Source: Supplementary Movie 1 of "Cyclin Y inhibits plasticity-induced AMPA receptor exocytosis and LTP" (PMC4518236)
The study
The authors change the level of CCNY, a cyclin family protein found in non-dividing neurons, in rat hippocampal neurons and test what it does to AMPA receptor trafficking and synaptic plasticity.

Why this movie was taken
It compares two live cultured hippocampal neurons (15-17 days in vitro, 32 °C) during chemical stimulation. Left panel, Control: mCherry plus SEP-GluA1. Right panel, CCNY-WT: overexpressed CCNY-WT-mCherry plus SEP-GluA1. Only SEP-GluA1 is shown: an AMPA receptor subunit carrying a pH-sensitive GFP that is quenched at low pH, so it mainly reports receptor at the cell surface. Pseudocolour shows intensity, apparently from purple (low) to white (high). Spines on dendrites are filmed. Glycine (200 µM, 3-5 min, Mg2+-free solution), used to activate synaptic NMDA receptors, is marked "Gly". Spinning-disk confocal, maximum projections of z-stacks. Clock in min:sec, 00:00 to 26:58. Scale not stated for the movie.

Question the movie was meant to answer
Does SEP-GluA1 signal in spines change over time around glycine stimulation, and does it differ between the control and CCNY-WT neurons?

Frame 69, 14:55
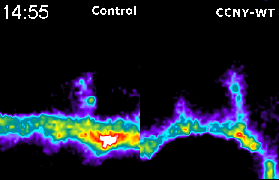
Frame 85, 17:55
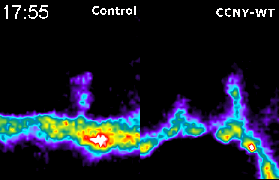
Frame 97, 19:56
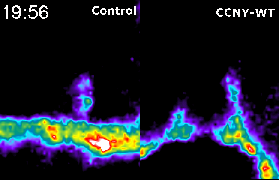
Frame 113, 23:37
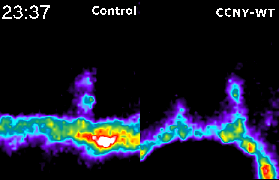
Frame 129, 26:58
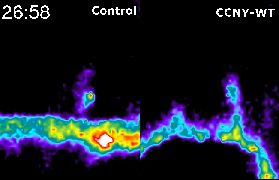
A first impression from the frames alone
The retained cluster lies off the protrusion's axis, as if a short second spine overlapped the long faint one. Seen: from 14:24 and in most later frames (14:55, 19:06, 19:56, 21:16, 26:58) the cluster sits along one flank, while weaker signal extends to the other flank and up to the head. It becomes compact and persistent while the head stays faint. Inference: the projection may merge a short spine, enriched or newly formed after glycine, with an older unresponsive one. An asymmetric neck or a neck-lodged organelle would look alike. If it is a second spine, dividing its gain by the original protrusion's baseline gives a misleading fold change.

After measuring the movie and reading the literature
Receptor spot sits slightly off a spine's axis
In one control protrusion, a bright patch of receptors that appears after stimulation sits about 0.1 micrometre to one side, a shift too small for this microscope to show whether it is a second overlapping spine or an uneven patch in a single one.

After glycine, one thin Control protrusion gains a bright SEP-GluA1 spot between its faint head and the dendrite. What would decide whether this is a second spine, the mCherry outline and separate z-planes, is not available, so the structure remains untested.

The spot is off-axis, as the reader saw. In frames 66-129 it is right of the outline midpoint in 63 of 64 frames, by 3.9 px at a low outline level, and 4.0 px [3.7-4.3] right of the head-to-base line. That is about 0.13 µm by the Fig. 4a bar, less than half the width of the spot. The size depends on where the outline is drawn: at half of peak it is 1.0 px, right in 51 of 64. The lean begins near frame 31, as signal bulges from the shaft, rather than at frame 66.

Is it distinctive? Of five other protrusions measured, four show no consistent side, but the shCCNY+Rescue spine, which gained no new cluster, is as lopsided leftward (37 of 48 frames). An off-centre peak therefore does not identify an added spine.

The shape leans towards one protrusion. Its bright ridge runs in one shallow bow from base through spot to head, and the dim left flank accompanies head and gap too. Only one base is visible, though my test misses stalks closer than about 0.3 µm. Several results go the other way: before glycine that row had no clear lean, the bulge grows out of the shaft, a dip separates spot and head, and the added signal is strong below but weak at the head. A short overlapping spine thus stays possible, at about one in five.

The warning about fold change stands in part. In display units (frames 86-129) the lower half rises about 5-fold, the head 1.0-1.3-fold, and the pooled protrusion 2.3-2.6-fold, while the dendrite falls to 0.78. Most of this protrusion's pooled gain is below its head, whatever the structure is called. These clipped values are not the paper's ΔF/F0.

Fig. 4a shows the spot under one arrow as one spine; Supp. Fig. 3 and the model in Fig. 6 show no second spine for it, and the passages read do not discuss it. Merging of close spines (PMC6014725) and receptors staying near the insertion site (PMC6193507) are both known. What is new is only this spot's position in one protrusion.

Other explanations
1. Short second spine overlapping the long one (first reader), about 20-25%. For: bulge growing from the shaft in frames 33-40, new asymmetry only with the new signal, dimmer base, weak head response. Against: one visible base, continuous ridge, similar lopsidedness in a non-responding spine, shift under the resolution limit. Not excluded.
2. Receptor-bearing organelle lodged in the neck, a version of the best explanation. Fits compactness and outward movement, but SEP is dim at low pH, so the compartment would need to be near neutral. Untested.
3. Artefact, about 10-15%. Registration cannot create a within-frame offset and the tall CCNY-WT spine has none, but the size depends on outline level, and tilt flattened by maximum projection can give a one-sided flank. Bleaching does not explain the gain: the dendrite falls to 0.78 while the cluster rises.
4. Shared movement of head and cluster: rho 0.28 (x) and 0.27 (y), no better than cluster with dendrite spot in x (0.31). Uninformative.

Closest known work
Nearest for the stimulus and reporter: PMC6193507 (review, opened): glycine-induced GluA1 exocytosis into spines beside the synapse; inserted receptors spread or stay near the fusion site. Does not address this sideways spot.
Nearest for the second-spine idea: PMC6014725 (opened): 2P-STED finds 32% more spines than 2P, partly because close spines merge, biasing turnover. Different preparation.
PMC4518236 (source, opened): displays the spot, treats the protrusion as one spine.
PMC5624785 (opened): synaptopodin puncta in or at the base of about 25% of spines, nearly all of those with recycling endosomes; no glycine response in the passages read.
PMC4739495 (opened): the neck limits membrane-protein diffusion; no GluA1 build-up shown.
PMC6728136 (opened): small spines added by 2 h after LTP, none at 5 min, P15 slices.
Left as new: only the position of the spot in this one protrusion.

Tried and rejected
- Shared jitter of head and cluster: uninformative.
- Two-Gaussian row fits: better, but at head and gap rows too, so not specific.
- Base-peak count: blind below 10 px for summed signals; its maximum-projection version was unrealistically sharp and not used.
- Off-axis peak as a sign of a second spine: rejected, the Rescue spine shows it too.
- First colour-scale order misplaced two colours; corrected. Movie 2 used the same scale by nearest colour.
- Fold changes use display values clipped at black, so are not true ΔF/F0.

